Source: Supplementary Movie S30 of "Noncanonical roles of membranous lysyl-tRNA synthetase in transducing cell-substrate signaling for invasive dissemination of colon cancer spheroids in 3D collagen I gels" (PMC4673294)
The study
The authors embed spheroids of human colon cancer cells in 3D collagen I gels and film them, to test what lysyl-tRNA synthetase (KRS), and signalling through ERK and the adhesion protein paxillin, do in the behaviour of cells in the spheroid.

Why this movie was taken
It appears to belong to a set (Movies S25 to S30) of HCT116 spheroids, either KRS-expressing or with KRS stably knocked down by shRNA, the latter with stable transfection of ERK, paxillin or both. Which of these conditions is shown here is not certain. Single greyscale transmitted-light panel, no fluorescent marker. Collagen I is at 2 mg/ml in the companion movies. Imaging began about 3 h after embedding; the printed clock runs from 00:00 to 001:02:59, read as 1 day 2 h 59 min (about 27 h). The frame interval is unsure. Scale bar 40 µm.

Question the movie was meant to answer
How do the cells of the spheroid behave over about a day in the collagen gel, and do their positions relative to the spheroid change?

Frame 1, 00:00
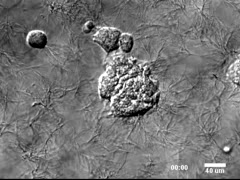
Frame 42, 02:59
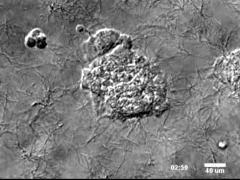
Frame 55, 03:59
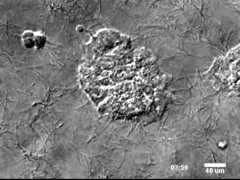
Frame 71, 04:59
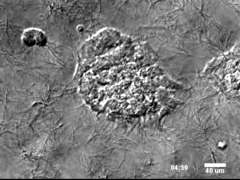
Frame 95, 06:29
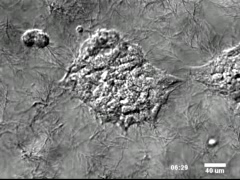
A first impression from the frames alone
The gel is drawn in by steps, with a jump when the two spheroids' tips first line up. Seen: the particle moves toward the gap in the first hour, hardly moves until 04:59, then shifts by very roughly 10-15 µm within one half-hour interval to 05:29. The isolated body and the tethered small cell far from the gap do not shift comparably. At 05:29 a long tapered process and a fine straight strand first join the facing tips. Established: contracting cell clusters can align and tense collagen between them. Inference: the gel may yield or the cells may engage in a sudden mechanical event, such as a shared fibre band becoming tensed, rather than by steady pulling. The notes measured the early shift and small fibre shifts after 05:29, but not this jump. A refocus at 05:29 could contribute.

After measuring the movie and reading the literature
Gel shifts abruptly towards one cell cluster, once
In one movie, between two half-hourly images, roughly the right half of the visible collagen gel moved about 13 micrometres towards a cell cluster, carrying a second cluster's near edge with it, and then crept on for two to three hours; the cause is not known, but a strand tightening between the clusters does not fit.

The cause of this event cannot be tested with these data, and it is a single event: one jump in one of six movies.

The jump itself is real. Between 04:59 and 05:29 the bright particle moves 6.5 px, about 12 µm, after three intervals of only 0.1-0.24 px. New images come every half hour, so the true duration is unknown. Afterwards it creeps the same way with a time constant near 1.1 h; the first-hour movement decays too, near 1.7 h, and looks like a transient after filming began rather than a separate step.

The first reader took this as gel drawn into the gap between two spheroids. Tracking fibre texture says otherwise. The left third hardly moves; displacement rises across the left spheroid to 6-8 px on the right, including gel far above the gap. It is still rising towards the right edge (-2.1 px per 100 px, 95 % -3.4 to -0.9), so the gel is compacted as it moves, not carried as a rigid block. The left spheroid's right flank goes 5 px left. A strand tightening between the tips should have pulled it right. The gap closes by only about 5 µm.

The focal plane changed in the same interval. That alone does not explain a steep gradient or the motion that follows in steady focus, but it may explain why the strand first appears then.

S27 shares this movie's vertical jitter (r=0.81, 31 steps), though not its horizontal jitter, so it was probably filmed alongside; its gel stays still at 05:29. Companion movies show largest gradients of 0.15-0.42 % against 3.2 % here. The event therefore appears local to this gel or well.

My preferred reading, at 45 %, is that gel on the right lost some anchorage out of view and moved towards the contractile left spheroid. A physical disturbance of this well (27 %) and a pull from cells outside the frame (20 %) are live rivals. The weaker shift of the same corner in the first interval counts somewhat for disturbance or settling. Beads, several planes and minute-scale frames, with the gel edge in view, would decide.

Figure 5E shows this sample (shKRS2-3 with paxillin) at 3:30 and 7:00, either side of the jump, without remarking on it. Fast displacement then slow relaxation is published for deliberately cut spheroid gels (PMC4896628). What is left as new is one uncommanded example. The practical lesson is to correct for gel motion before judging migration in this movie.

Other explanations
1. Local physical disturbance of this gel or well (bubble, medium flow, drying, settling), about 27 %. FOR: focus change; decaying transients after start of filming and after the jump; single occurrence. AGAINST only a stage-wide form: S27 shares the vertical jitter (r=0.81, 31 steps, jump and first step excluded; permutation p<0.001) but moved (0.01, 0.14) px at this step. Caveat: horizontal jitter is not shared (r=-0.01), so simultaneous filming is likely, not proven.
2. Sudden contraction or pulling by cells, including the off-frame part of the right spheroid, about 20 %. FOR: y convergence; creep converging on the facing tips. AGAINST: motion far above the gap equals that in it, and everything moves left.
3. The first reader's shared band becoming tensed, about 5 %. FOR: process and line appear in that image. AGAINST: it should draw the left spheroid rightward; its flank went 5.0 px left (19 blocks). The line may simply have come into focus.
4. Refocus, drift or registration error alone, about 3 %. AGAINST: steep one-sided gradient in recognisable bodies; continued motion in steady focus. A true refocus-only control was not available (the S27 dip at frame 37 is mainly a brightness drop).

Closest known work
NEAREST: PMC4896628 (opened at passages). Same: spheroids tense collagen and contraction slows with time; laser ablation gives rapid fibre displacement then decaying relaxation; one-sided cutting removes tension on that side. Differs: release there was deliberate; their ~14 µm accumulated over many hours. Left as new: only that one uncommanded, within-30-min, one-sided shift of similar size was seen here.
PMC7192581 (opened at passages): tracks collagen displacement around spheroids to infer contractility, subtracting stage drift. Same measurement; no abrupt one-sided shift in the passages read.
PMC5635002 (opened at passages): cell pairs irreversibly bundle collagen; model cross-links slip above a force threshold. Same: yielding under traction; differs: local bundle between cells.
PMC11069407, PMC6650198: seen only as search abstracts.

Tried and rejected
Repeated or spliced frames. Whole-frame drift. Refocus alone. Stage-wide jolt (S27). Uniform magnification: x gradient -3.4 %, y gradient -0.4 % on the dense grid (3.2 % on the coarse grid of). My own first wording, a plateau or near-rigid block on the right, was rejected by the slope test in a check. Using S27 frame 37 as a refocus control was dropped because mean brightness fell from 84 to 52. Checks returned no output and are not used. Scattered low-correlation matches near the right spheroid in a check are not relied on beyond the stated rough value.

